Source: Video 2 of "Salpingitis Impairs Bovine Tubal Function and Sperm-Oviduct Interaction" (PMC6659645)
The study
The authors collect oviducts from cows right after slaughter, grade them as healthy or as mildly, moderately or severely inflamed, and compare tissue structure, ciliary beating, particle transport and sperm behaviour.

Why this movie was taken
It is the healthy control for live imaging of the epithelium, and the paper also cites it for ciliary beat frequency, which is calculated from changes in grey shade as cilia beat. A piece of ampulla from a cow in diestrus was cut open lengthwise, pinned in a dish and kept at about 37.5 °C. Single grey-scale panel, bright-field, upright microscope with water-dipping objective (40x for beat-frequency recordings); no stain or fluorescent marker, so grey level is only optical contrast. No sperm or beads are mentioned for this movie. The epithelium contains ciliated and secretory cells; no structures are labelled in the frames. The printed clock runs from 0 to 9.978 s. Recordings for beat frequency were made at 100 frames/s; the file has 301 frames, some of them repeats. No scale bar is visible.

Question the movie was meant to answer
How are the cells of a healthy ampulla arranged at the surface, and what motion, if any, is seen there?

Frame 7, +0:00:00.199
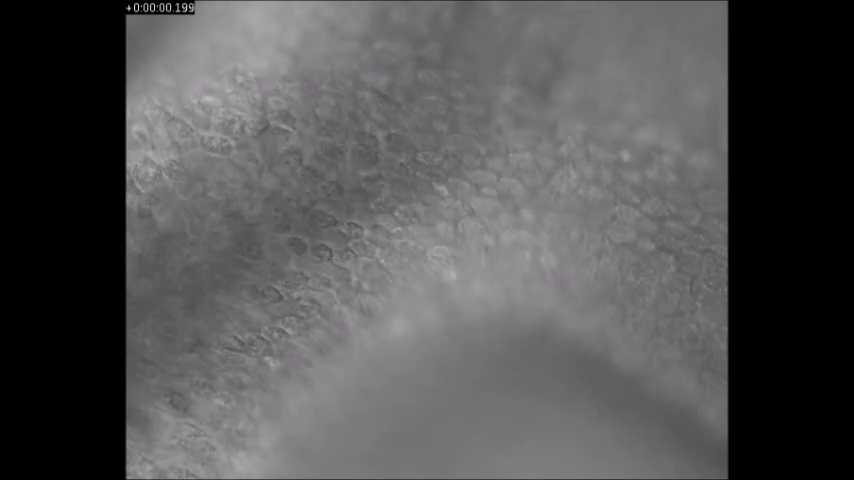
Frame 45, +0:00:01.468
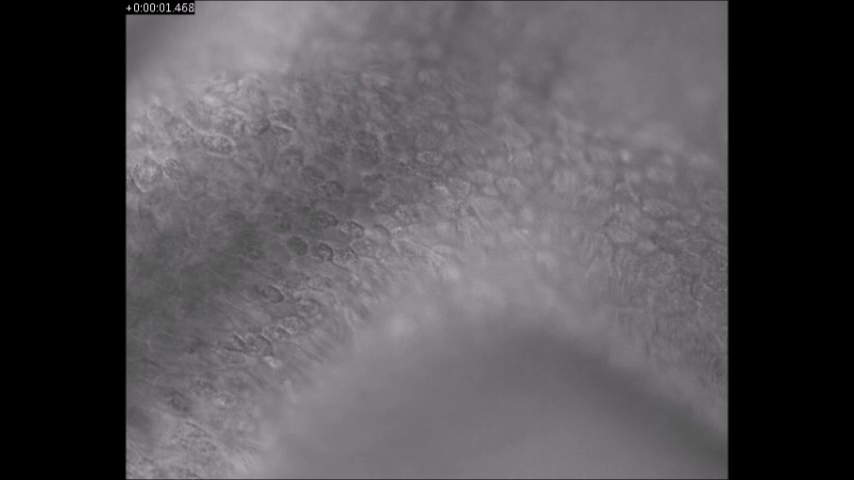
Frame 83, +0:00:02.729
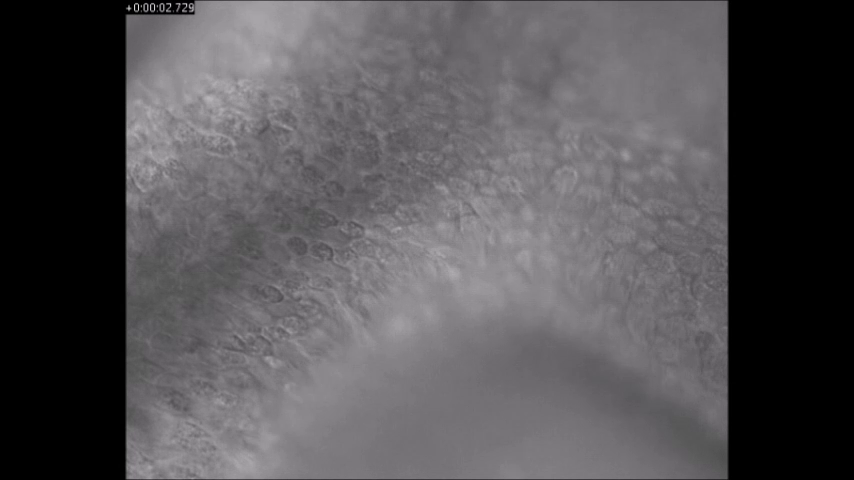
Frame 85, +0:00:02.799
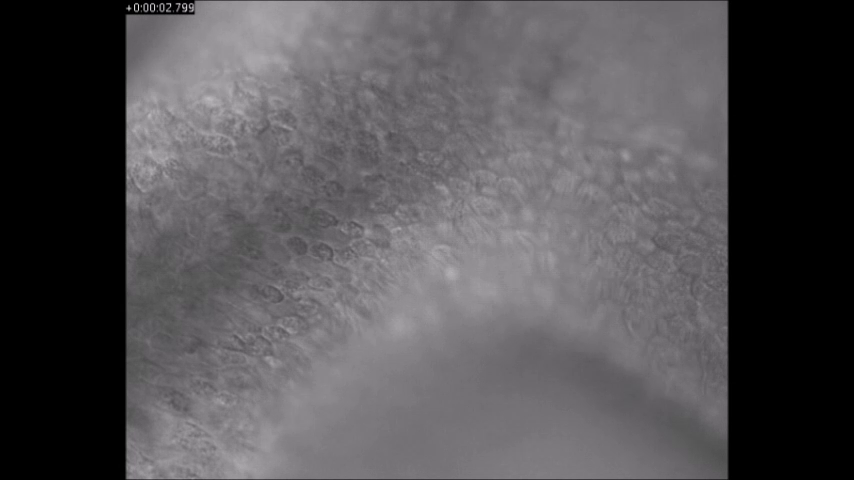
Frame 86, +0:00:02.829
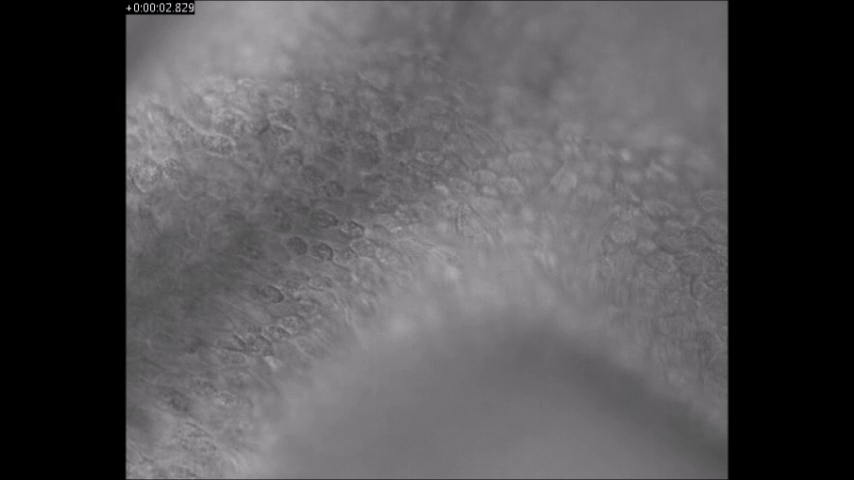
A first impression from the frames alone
Neighbouring ciliary tufts seem to keep two different, stable rates. My earlier notes put grey-level rhythms at about 19-20 cycles per second over one tuft and about 26 over another on the same edge, each unchanged through the movie. Cells sharing one bath and temperature would then have their own pacemaking state (ciliary length, load, calcium or cAMP level, or mucus cover) and would not be entrained to one rhythm. An average beat frequency would hide this. A caution is needed: the file holds about 30 frames/s, with mostly alternating 30 and 40 ms steps. A 26-per-second rhythm is therefore only weakly separated from about 4 or 34 per second, and 20 from about 10 or 40. If the second site really runs near 4 per second, it is a slow or impaired tuft, or a passively dragged strand, which is also worth knowing.

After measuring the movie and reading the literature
Neighbouring oviduct cilia patches beat at different rates
In one field of a healthy cow oviduct, 65 small patches of beating cilia each held their own fairly steady rhythm, between about 15 and 28 beats per second, and most differed from their nearest neighbour, as already described in the mouse oviduct.

The lining of the cow oviduct carries tufts of cilia that stir the fluid moving eggs and sperm. The first reader suspected that two tufts in this healthy ampulla beat at different steady rates, about 20 and 26 per second, but feared that the thinned movie might disguise a slow 4 per second rhythm.

The printed clock settles this. Frames were picked irregularly from a 10 ms series, so false copies of a rhythm reach only about two thirds of the true power. Rhythms added artificially to moving tissue were identified in all 1,400 trials, including 4.24 against 25.76.

Three places fitting the description beat at 25.76, 21.16 and 20.00 per second. The first two are about 35 pixels apart, by eye one or two cells. Each holds within about 0.2 per second through four successive windows, and the slow alternative is disfavoured at each.

They are not special. Of 69 patches, 66 peak between 14 and 29 per second in an unrestricted search and 65 pass the alias test, with mean 21.7. Of these 65, 48 differ from their nearest neighbour by at least 1 per second. Against this, three patches share an unexplained 36.2 per second, perhaps not ciliary, and 12 of the 65 match their neighbour. The severe-inflammation movie shows 13 patches with mean 17.2, weaker but stable. Two sperm movies could not decide. So the pattern repeats in one of four movies opened.

There is no rhythm common to the field, but 'not entrained' is too strong. Seven of 13 close same-rate pairs keep a fixed phase relation, against none of 33 distant pairs. As these seven are only 8-16 pixels apart, they may be parts of single tufts.

What is seen is separate, stable rates in small patches of one field from one cow. That a patch is one cell is inferred. Why rates differ (length, load, calcium, cAMP, mucus) is untested.

The source paper measures beat frequency in single cells and plots its coefficient of variation, about 17% in controls. Figures 5 and 6 and the passages read contain no map or comparison of neighbours. The pattern itself is known: a mouse oviduct study says cilia form patches and neighbouring areas beat at distinct frequencies, and in zebrafish stable frequency patches limit synchrony to local domains. The observation is real, and ordinary.

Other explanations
1. The 26/s site is an alias of about 4/s (slow or dragged strand): under 3%. The 4.25/s alias has 0.68 of the power, as the window predicts, and an injected 4.24/s tone was never taken for 25.76. The procedure can return slow rates: it does in the severe sperm movie, with assumed times.
2. Alias at 34/s: under 3% (0.03 of the power). Rates above 50/s cannot be told from their mirror on a 100/s grid; not plausible for oviduct cilia (established knowledge).
3. Harmonics of one rhythm: under 3%. A continuous 15-28/s spread without whole-number ratios; power at twice the rate mostly 0-3%, at most 5.5%, where testable.
4. Compression, repeated frames, vibration or flicker: under 3% for the 65 patches. Background shows no such line; drift under 0.5 px. A shared source is, however, a possible reason why 3 separate patches all read 36.2/s.
5. Chance: under 1% (null; windows).
6. One patch passively moved by another: about 10% for individual patches; it would copy a rate, not make a new one. It could also explain same-rate pairs.

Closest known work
Nearest: PMC4538602 (mouse oviduct, 2015; opened). It states of ampulla and isthmus in vivo that 'cilia are organized in patches of different sizes and the cilia from neighboring areas beat at distinct frequencies', citing an in vitro precedent (Shi et al. 2011, identified; not opened, not found by search). Same: tissue, patches, neighbours differing. Differs: mouse, mainly OCT, about 4-8/s. Left as new: only a count in one bovine field and its steadiness over 9 s.
PMC9940908 (zebrafish nose and brain, 2023; opened): stable frequency patches, synchrony only local. Same pattern, other organ and species, far deeper.
PMC4832340 (bovine ampulla, LPS; opened): control 17.5 +/- 4.8 Hz, no map in the passages read.
PMC2887877 (mouse oviduct; opened): 23.3 +/- 3.8 Hz between animals; two non-adjacent cells recorded in parallel; no map in the passages read.
PMC7536416 (bovine oviduct and sperm; opened): CBF in ciliated cells; no map in the passages read.

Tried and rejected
Against or unexplained: three patches at 36.2/s, at (438,5), (588,112) and (604,124), fail the 14-29/s description; the largest has no line at the half-rate 18.1/s and several other peaks. The 69-patch mean in a check came from a search limited to 10-29/s and so mislabelled these; the unrestricted count replaces it. I first read one same-rate pair, (186,198) and (197,167), as locking between cells. Its phase relation is fixed (R 0.99), but its edges are 9 px apart, so one tuft is as likely. Some same-rate close pairs do not hold phase (R 0.04, 0.15, 0.25). Clock reading failed for both sperm movies. The causes named by the reader cannot be tested here.

